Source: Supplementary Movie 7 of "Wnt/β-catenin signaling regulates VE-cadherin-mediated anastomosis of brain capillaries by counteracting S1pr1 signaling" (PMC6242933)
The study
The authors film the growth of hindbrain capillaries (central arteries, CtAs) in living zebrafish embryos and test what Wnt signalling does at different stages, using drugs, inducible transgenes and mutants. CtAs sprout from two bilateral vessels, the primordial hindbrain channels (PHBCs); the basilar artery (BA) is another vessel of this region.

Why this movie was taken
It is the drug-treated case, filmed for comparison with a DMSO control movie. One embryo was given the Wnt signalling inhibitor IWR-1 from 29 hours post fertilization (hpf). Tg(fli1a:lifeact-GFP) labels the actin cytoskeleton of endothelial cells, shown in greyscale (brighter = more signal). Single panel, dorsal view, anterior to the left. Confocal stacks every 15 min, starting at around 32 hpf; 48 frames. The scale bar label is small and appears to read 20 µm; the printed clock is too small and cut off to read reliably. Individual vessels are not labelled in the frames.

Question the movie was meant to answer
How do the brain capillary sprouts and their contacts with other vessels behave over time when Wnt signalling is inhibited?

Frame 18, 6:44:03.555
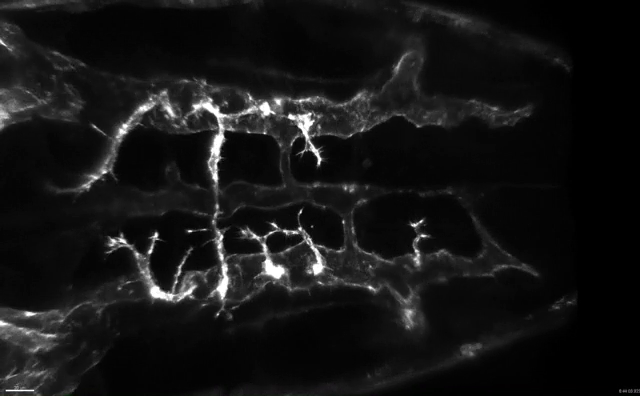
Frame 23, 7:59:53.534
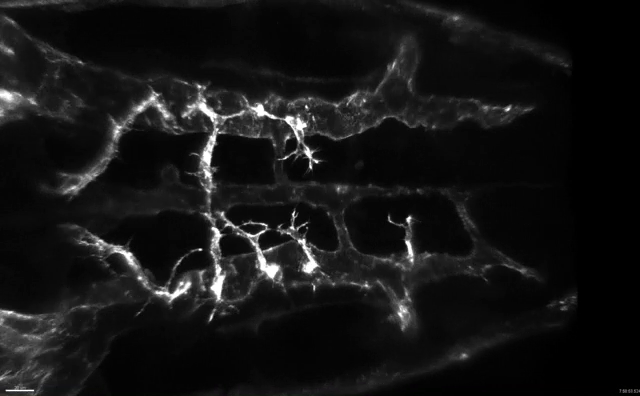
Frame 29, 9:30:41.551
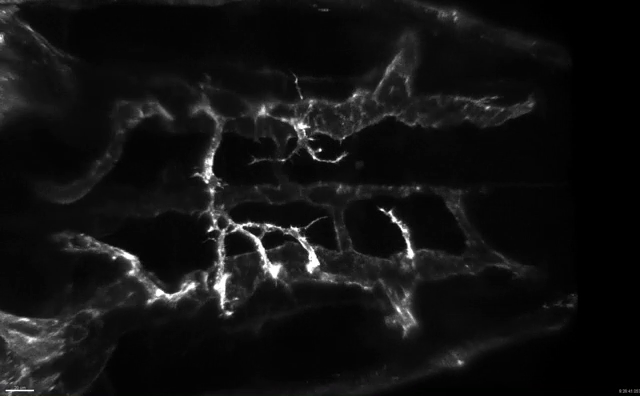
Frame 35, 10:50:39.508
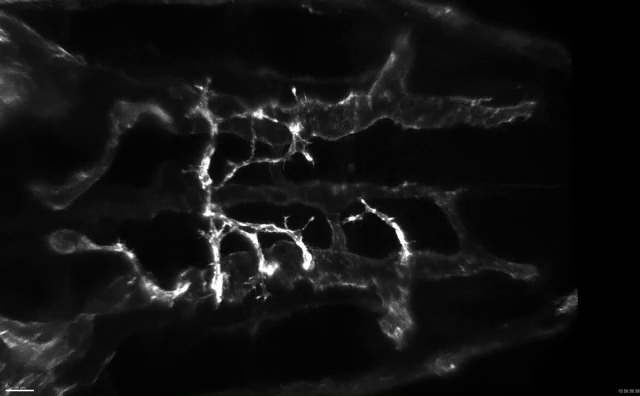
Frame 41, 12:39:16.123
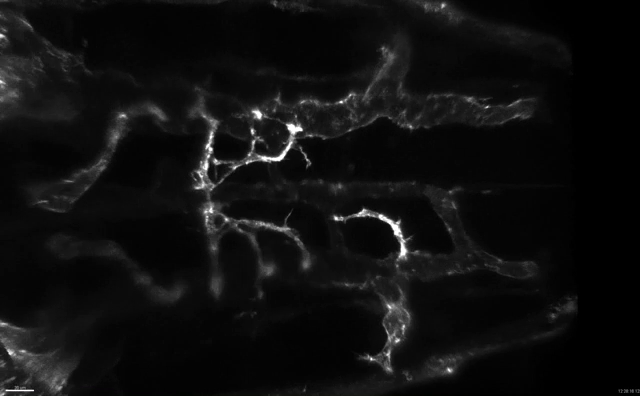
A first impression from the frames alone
Late sprouts converge on the first joined pair, which acts as a hub. Seen: the neighbouring compact-cell sprout and its chain on one side, and the chain sprout on the other, all attach to the first joined pair and not visibly to the BA beside it. The posterior sprout instead approaches a dim paired-wall link and pulls back in frame 48. Inference: actin-rich CtA sprouts may be more adhesive or more attractive to one another than to the early PHBC-BA vessels. Nearness alone could explain the pattern.

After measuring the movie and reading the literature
Brain capillary sprouts join neighbouring sprouts
In one fish embryo with Wnt signalling blocked, three of four late brain capillary sprouts joined another capillary sprout, as sprouts also do in an untreated embryo, and the source paper already counts such connections.

First, what failed. The claim that late sprouts avoid the basilar artery (BA) needs depth data, which these flat projections lack, and a measure able to see BA contacts. Mine cannot: in the DMSO movie a capillary visibly continuous with the BA reads only 18-28, overlapping readings I had taken as no contact. A contact-lifetime comparison with DMSO and the ablation test could not be run.

What is seen is narrower. In this one IWR-1 embryo, three of four late sprouts join another central artery (CtA), two of them reaching the first joined pair directly. On the lower side a bright bridge from the middle sprout to the first CtA forms at frame 19 and lasts to frame 48; the third sprout had already joined the middle one. On the upper side a chain crosses a dim early vessel and reaches the first CtA at frame 34, landing 3-4 pixels from the projected BA wall, so BA contact there stays possible. Brief probes touch the projected BA edge on the lower side. The posterior sprout joins no CtA; its frame-48 retraction is within normal wandering.

The pattern is not peculiar to the drug. In DMSO, four of four chosen neighbour joins were detected by the same measure, and by eye all four dorsal movies opened, two control and two inhibited, show neighbour joining. The IWR-1 sprouts stay thin after joining, which is the paper's own result.

The cause is untested. Two-dimensional nearness does not explain everything: in frames 24-32 the upper tip lay nearer the BA wall than the first CtA, with the distances equal by frame 33. But the paper's diagram shows CtAs arching dorsally above the BA, and lateral views show sprouts rising off the parent vessel, so sprouts and older CtAs may simply share a layer. Greater sprout-to-sprout adhesion is not favoured by the lower junctional VE-cadherin and Esama after IWR-1.

The source paper already states and counts the finding: ectopic CtA connections and fewer BA connections after inhibition, with interconnection raised by IWR-1 but lowered by dnTcf; similar chains appear in Supplementary Figs 3 and 4 and Fig. 5. The nearest outside paper opened, PMC12702683, reports that older sprouts connect to existing CtAs and that cxcr4a mutant sprouts tend to join nearby ones. What remains new is join timing in one embryo. I score it low.

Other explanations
(1) CtA sprouts prefer one another by adhesion or attraction, about 8%. For: brief probes at the projected BA edge, against a 30-frame CtA join; upper tip nearer the BA in frames 24-32 yet reached CtA1. Against: the assay cannot read BA contacts; it landed 3-4 px from the BA; the posterior sprout went to a dim link; VE-cadherin and Esama at junctions are reduced, not raised, by IWR-1 (Fig. 3b); no depth.
(2) Nearest neighbour in 3D or a shared tissue layer: part of the best explanation, untested.
(3) At least one BA contact missed: about 40%, raised after the DMSO check. It removes the 'not the BA' half, not the CtA joins.
(4) Lost chemokine guidance, as in cxcr4a mutants (PMC12702683): untested, under 5%.
(5) Projection overlap or brightness change faking a CtA join: continuous bridges for 15-30 frames and formation away from the steps argue against it; under 5%, though true fusion is not shown.

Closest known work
PMC6242933 (source, opened): same drug and stage; counts CtA interconnection and BA connection at 48 hpf; differs only in not following each probe. PMC12702683 (passages opened), nearest outside paper: from 3 dpf sprouts from the PHBC normally connect to existing CtAs, and cxcr4a mutant sprouts 'tend to connect to nearby sprouting ECs'; differs in age and gene. It cites Bussmann 2011 for Cxcl12b guidance to the BA, which I did not open. PMC5929932 (hars mutant; abstract only). PMC11855996 (opened; pectoral fin). Left as new: only per-probe timing in one embryo, with no mechanism.

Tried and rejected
My first version gave upper distances of 24-36 and 44-88 px from tip tracking that jumped to the wrong point; replaced by lower-threshold tracking, though that still flickers by up to about 20 px between frames. BA path readings as evidence of no contact: rejected after the DMSO check. DMSO readings fall again after joining (for example sprout 2 to CtA1 back to 5-15 from frame 13) because fixed boxes lose the moving, lumenising vessels; the measure times joins there but does not measure lifetimes, so lifetimes were not compared. Frame-48 retraction: rejected. Movie 8 as a zoom of this movie: layout differs by eye, not proven. Searches 22, 23, 27, 28, 32 found no paper on per-probe partner choice.

